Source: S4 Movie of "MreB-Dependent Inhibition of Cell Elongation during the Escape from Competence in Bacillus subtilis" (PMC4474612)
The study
The authors examine the expression and localization of the three actin-like proteins of the rod-shaped bacterium B. subtilis (MreB, Mbl and MreBH) as cultures pass from exponential growth into stationary phase, when a small fraction of cells becomes competent for DNA uptake. Earlier work showed that in exponentially growing cells these proteins form membrane-associated assemblies that move across the long axis of the cell.

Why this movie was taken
It is the stationary-phase recording of Mbl, one of a set of movies covering MreB and Mbl in the two growth phases. Strain NC122 expresses a functional Mbl-GFP fusion (green) at native levels; it also carries ComGA-RFP, a competence marker, which is not shown here. Cells were grown in competence medium at 37°C to about 2 h after entry into stationary phase; the paper says these movies were made on non-competent cells. TIRF microscopy, which lights only a thin layer next to the coverslip; single green channel, 500 ms exposure, 1 image per second for 30 s. No scale bar given.

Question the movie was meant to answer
Where is Mbl-GFP in a stationary-phase cell, and how does its signal behave over time?

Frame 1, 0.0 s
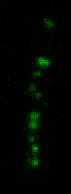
Mbl is one of three actin homologues in *B. subtilis*. It polymerises with ATP into short filaments that bind the inner face of the membrane and associate with the machinery building the lateral wall. In exponentially growing cells, earlier work showed that these assemblies travel across the long axis. Other studies indicate that wall synthesis itself drives this travel, with the filaments orienting the enzymes so that the cell elongates as a rod of constant width. Mbl patches therefore serve as an indirect readout of elongation activity. About 2 h into stationary phase, as growth slows, this recording asks whether Mbl still forms membrane assemblies and whether they still move.

At this moment Mbl-GFP is still concentrated in discrete assemblies at or near the membrane facing the coverslip, rather than spread evenly. About nine patches of unequal brightness lie in a row along the rod axis, separated by nearly dark stretches. The two largest probably hold several unresolved filaments, while dim ones may hold less Mbl or sit deeper in the evanescent field. No cell outline or septum is visible, but the row's length relative to its width suggests a chain of cells. One frame cannot show whether the patches move, stay put or turn over.

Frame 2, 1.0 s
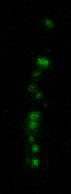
The Mbl assemblies hold their places over this second: each patch seen at the start is still in the same position along the row, and none clearly appears or disappears. The double patch looks slightly dimmer and the endmost patch slightly more compact, but differences this small are within frame-to-frame noise and are not evidence of filament turnover.

This persistence suggests that most of the visible Mbl is held in assemblies. Free monomers would diffuse across a cell well within the 500 ms exposure and blur into a haze.

It does not yet show that the patches are immobile. In growing cells, other work puts the speed of such patches at a few tens of nanometres per second, so even an actively travelling assembly would shift by much less than its blurred width in 1 s. Crossing the exposed face of the cell should take roughly 10 to 30 s, so the following frames are the real test of whether wall synthesis is still driving Mbl.

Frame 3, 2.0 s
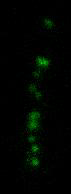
The Mbl assemblies remain anchored where they were. Every patch keeps its place along the row and across the cell width, including the pair nearest the end of the row, and no patch clearly forms, splits, merges or vanishes. The dim patch beside that pair looks slightly more distinct and its neighbours slightly weaker, but changes this small in so faint a signal are no more than noise, perhaps with a little bleaching.

Two seconds of stability does argue against patches wandering freely in the membrane. A small membrane-bound complex diffusing at about 0.1 µm²/s, a typical value for bacterial membrane proteins, would stray by several hundred nanometres in this time. The Mbl is therefore probably held in larger filaments, tethered to wall-synthesis complexes, or both. Slow directed travel remains possible: at growth-phase speeds, the shift since the start would still be under about 100 nm, less than the blurred width of a patch.

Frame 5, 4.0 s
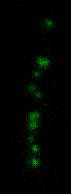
Mbl stays in fixed membrane assemblies, and the first four seconds now begin to count against growth-phase travel. At 20-50 nm/s, an assembly would have moved about 80-200 nm since the start, up to more than half of a blurred patch width. Yet the compact patches near the row's end and the offset pair further along show no consistent sideways shift, making the faster end of that range unlikely here. Slower travel is still possible. If these patches are paused, wall synthesis may no longer be driving them, but the movie does not measure synthesis directly.

The dim patch beside the double patch fades over this interval without moving. Losing Mbl subunits or lifting slightly from the membrane could do this, but so could bleaching or noise in so weak a signal.

If the smallest patches are close to diffraction-limited, roughly 250-350 nm across, the row is about 6-9 µm from first patch to last. That is long for one stationary-phase cell, so two or more joined cells remain the likelier reading.

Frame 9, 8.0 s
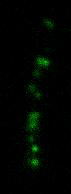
The Mbl assemblies are still held in place, and eight seconds makes growth-phase travel unlikely for the ones that can be followed best. At 20-50 nm/s, a patch would by now have moved about 160-400 nm, roughly its own blurred width. Instead, the two compact patches near the row's end and the offset pair further along keep their positions across the cell to within a small fraction of that width.

Mbl therefore appears to remain assembled while its transport is stalled or very slow. Reduced wall synthesis as growth slows is a plausible cause, since other work links synthesis to this motion, but filaments uncoupled from still-active enzymes could look the same.

One very dim speck may be an exception. It lay just beyond the offset pair, toward the double patch, was visible on and off up to 6 s, and is not seen at 7 or 8 s. It could be a small Mbl assembly that came apart or left the illuminated membrane, but it sits so near the detection limit that bleaching or compression could also hide it. The nine clear patches all remain. The compact patch second from the row's end is about a quarter brighter than a few seconds ago without moving, and the faint patch beside the double patch is still present, so its fading at 4 s was probably flicker, not Mbl loss.

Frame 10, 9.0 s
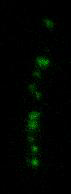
The Mbl assemblies remain stalled. Over this second every clear patch keeps its place along and across the cell, and none appears or is lost. The compact patch second from the row's end falls by about 30%, from an unusually bright value a second ago to a little below its earlier level, while staying put; a single bright second is better read as flicker than as Mbl joining and leaving. The double patch looks more clearly two-lobed, which fits the earlier idea that it contains at least two unresolved filaments or clusters.

Assembly without travel is not contradictory: in growing cells, antibiotics that block wall synthesis halt the directed motion of MreB filaments (reviewed in PMC5854468). Slower synthesis in stationary phase could probably do the same, perhaps because precursors run short. Another possibility is a partly de-energised membrane, since other work shows that losing membrane potential disturbs Mbl's normal pattern. Mbl-GFP alone cannot separate these causes, and very slow creep remains possible.

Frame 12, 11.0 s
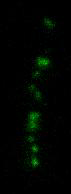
The Mbl assemblies stay stalled, and the evidence now covers the whole row rather than just the easily tracked patches. If Mbl were circling the cell at growth-phase speeds (20-50 nm/s, or about 220-550 nm since the start), several of the roughly nine patches should by now have left the illuminated strip of membrane, with others entering from the sides. Instead the same set remains, each in its place, including the offset pair mid-row, whose two members would drift apart or align if they moved independently.

The faint patch beside the double patch brightens a little without moving, which again fits flicker and argues against steady loss of Mbl there. The double patch keeps its extent, although the division between its lobes is less clear than at 9 s. Subunits could still be exchanging within these stationary assemblies; constant position and similar brightness cannot reveal that.

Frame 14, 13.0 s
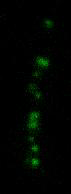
The Mbl assemblies remain stalled: over these two seconds every patch keeps its place, with none clearly lost or gained. Thirteen seconds now allows a rough speed limit. If the two compact patches near the row's end are diffraction-limited (about 250 nm wide), their sideways shift since the start is probably under a quarter of that width, so they move at no more than about 5 nm/s, several times slower than in growing cells. Slow creep is therefore nearly excluded for these two, less firmly for the dim or broad ones.

The faint patch beside the double patch dims again and the isolated far patch looks more compact, but both fit the earlier flicker. A weak haze persists on one side of the endmost patch. It may be a little dispersed or out-of-focus Mbl, so not all Mbl need be in the bright assemblies, though stray light could contribute.

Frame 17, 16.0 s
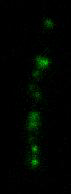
Mbl stays parked in the same membrane assemblies for another three seconds. At the faster end of growth-phase speeds (50 nm/s), a patch would by now have travelled about 800 nm, enough to cross the exposed face of the cell, yet the original set is still in place. The two compact patches near the row's end again show no clear net sideways shift, lowering their rough speed limit to about 4 nm/s.

Dim assemblies vary in brightness without moving: the faint patch beside the double patch and the more sideways-set member of the offset pair weaken, while the small patch next to the other large one looks clearer. The offset pair was distinct a second earlier, so this is flicker rather than Mbl loss. The double patch's lobes blur together again, so their separation remains uncertain.

Static patches alone would not be remarkable: in growing *B. subtilis*, only about a third of patches move directionally at a time, and the others diffuse or are confined (PMC5467245). What is unusual is that none of about nine travels. If each had a one-in-three chance, all would stand still only a few per cent of the time, so a stall shared along the row is more probable. This is one row, though, and it could be unusually inactive.

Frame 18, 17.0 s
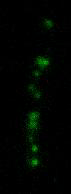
The Mbl assemblies are still stalled. The useful new evidence is that the sideways-set member of the offset pair, which had weakened at 16 s, is distinct again in its original place. A departing assembly would not be expected to return to the same spot within a second, and a replacement arriving exactly there is unlikely, so this supports flicker over Mbl loss or turnover of whole patches. The faint patch beside the double patch also becomes slightly clearer without moving.

The double patch looks two-lobed again, as at 9 s, with its lobes in line along the cell. That recurrence modestly favours two neighbouring filaments or clusters, although noise and compression could still shape the division. The other large patch changes texture but not position, so no internal rearrangement of Mbl can be inferred.

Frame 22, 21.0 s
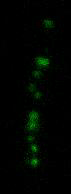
The Mbl assemblies remain stalled through these four seconds. Even at the slow end of growth-phase travel (20 nm/s), a patch would by now have moved about 420 nm, well beyond a blurred patch width, yet the compact patches near the row's end and the offset pair keep their places. For the two compact ones, the rough speed limit falls to about 3 nm/s. The whole row has shifted sideways together by about a tenth of a patch width since the start, which is drift of the sample and not transport of Mbl.

The faint patch beside the double patch brightens, dims and brightens again in the same place, so it is a persistent weak assembly rather than one steadily losing Mbl. A much dimmer speck between the isolated far patch and its large neighbour is clearest at 20 s. It is not new: a weak signal has been there since the start, so it is probably a very small or deeper-lying Mbl assembly that is parked like the rest.

Other work reports little or no exchange of monomers while MreB filaments travel, and only mild defects when their presumed active site is mutated (PMC6355991), so stable assembly can outlast transport. Parked filaments might let elongation restart quickly when nutrients return, but that is a guess this movie cannot test.

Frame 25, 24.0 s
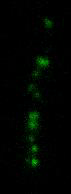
The Mbl assemblies remain stalled: the same set holds its positions through these three seconds. The two compact patches near the row's end show no sideways travel of their own, since their small shift is shared with the rest of the row. Both are still prominent, with the endmost at least as bright as at 21 s, so these assemblies show no sign of net Mbl loss. Balanced subunit exchange would remain invisible.

The faint patch beside the double patch weakens and becomes more diffuse without leaving its place, within its earlier flicker. In the offset pair, the member nearer the double patch reaches its lowest brightness so far, so a slow decline from bleaching or slight Mbl loss becomes possible there. The dim speck near the large patch weakens but stays above the gap around it.

The weak haze beside the endmost patch stays on the same side. Freely diffusing Mbl should spread more evenly, so I now favour a dim, fixed assembly where the membrane curves away from the coverslip, though stray light remains possible.

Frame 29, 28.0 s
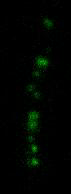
The Mbl assemblies are still stalled, now for almost the whole recording. In 28 s, growth-phase travel at 20-50 nm/s would have carried a patch about 560-1400 nm, the upper figure being roughly half the circumference of a typical *B. subtilis* cell. Instead the original set remains in order, and the rough speed limit for the two compact patches near the row's end falls to about 2 nm/s.

The offset pair weakens at 26 s, and its member nearer the double patch recovers in place a second later but is dim again now. Under the flicker, both members are roughly a tenth or more dimmer than in the first seconds, while the compact patches have changed little. Bleaching should affect all patches alike, so a slight loss of Mbl there, or a slight lift of the membrane from the coverslip, is possible but not shown. The double patch is again two-lobed, which adds modest support for two neighbouring filaments or clusters.

The speck between the isolated far patch and its large neighbour is still in the same place, so it is probably a very dim, fixed Mbl assembly near the detection limit. Its flicker is not evidence of assembly or loss. The haze beside the endmost patch also stays on the same side, still favouring a fixed, dim assembly.

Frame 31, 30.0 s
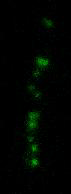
The Mbl assemblies finish the recording where they began: after 30 s, the nine or so original patches are still in the same order and places, with no clear transport, assembly or loss of a whole patch. In this stationary-phase cell or short chain, Mbl is thus still assembled near the membrane but not travelling detectably. For the two compact patches near the row's end, net motion is at most about 2 nm/s if patches are about 250 nm wide. Most of even that is shared by the whole row, which drifted sideways by about a seventh of a patch width; their motion relative to the row is below about 1 nm/s.

The isolated far patch dims slightly and the double patch's lobes differ more in brightness, both within flicker. The offset pair stays dimmer than at the start. The haze beside the endmost patch spreads toward its neighbour and changes shape, so I hold the idea of a fixed assembly there less firmly.

My word "stalled" implied earlier movement, which this movie does not show; "static" is safer. Reduced wall synthesis remains the likeliest explanation, but testing it would need a direct synthesis label, while photobleaching recovery could reveal hidden subunit exchange.

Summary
Mbl forms short membrane-bound filaments that associate with the lateral wall-building machinery. Other work shows that in growing cells wall synthesis carries these assemblies across the long axis. In this stationary-phase cell, or more probably short chain, Mbl-GFP is concentrated in about nine unequal patches along the row at 0 s, separated by nearly dark stretches. The patches are in the same order and places at 4, 13, 21 and 30 s, with none of the nine lost, merged or split. Faint patches flicker in place. Overall brightness falls by only a few per cent, but the offset pair ends about 13% dimmer, and one barely visible speck beyond that pair is not seen after 6 s. The whole row shifts sideways together by about a seventh of a patch width, which is sample drift. If patches are about 250 nm wide, the bright ones move less than about 1 nm/s relative to the row, against tens of nm/s for travelling patches in growing cells. Mbl therefore stays assembled without detectable travel. Reduced wall synthesis is a plausible cause, but it was not measured.

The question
Mbl-GFP lies in discrete patches at or near the coverslip-facing membrane, and its pattern is static for 30 s. The movie answers the behaviour part clearly for this cell or chain: the 0, 13 and 30 s frames show the same patches in place, and by 21 s even slow growth-phase travel would have been visible. The growth-phase movie of the same strain shows the contrast: many patches cross the cell within about 10 s, and after 30 s only about a quarter of the starting positions still hold a patch, against nearly all here. Even in growing cells only about a third of patches move directionally at a time (PMC5467245), so the notable point is that none does. Location is answered only partly. TIRF shows one face, there is no membrane outline, and poles, septa and the cell interior cannot be identified. Subunit exchange within patches is also hidden. Whether immobility is typical of stationary phase needs more cells.

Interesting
1. Patch sizes differ greatly. The double patch extends along the cell and looks two-lobed at 13 and 30 s; the other large patch is broader across it. They may be clusters of filaments, perhaps gathered as travel stops. In other work, a GFP-Mbl fusion made from an inducible promoter formed bands across the whole cell in stationary phase, while natively expressed MreB formed no long filaments (PMC6355991). The unequal size is clear here, but clustering is a guess. Super-resolution imaging through entry into stationary phase could test it.

2. A long Mbl-poor stretch separates the isolated far patch from its large neighbour, with one very dim speck near the neighbour that flickers in place throughout. The stretch may span a cell boundary, a wall region without elongation machinery, or membrane lifting from the coverslip. The gap is clear; its cause is unknown. A membrane dye and three-dimensional imaging would help.

3. Faint patches flicker yet return in place, as the offset pair did at 17 s, and that pair also dims slowly while the compact patches hold. Noise and bleaching are likeliest, but subunit exchange or slight loss from a fixed scaffold is possible (low confidence). Photobleaching recovery could reveal exchange, and adding fresh medium would show whether parked assemblies resume travel.

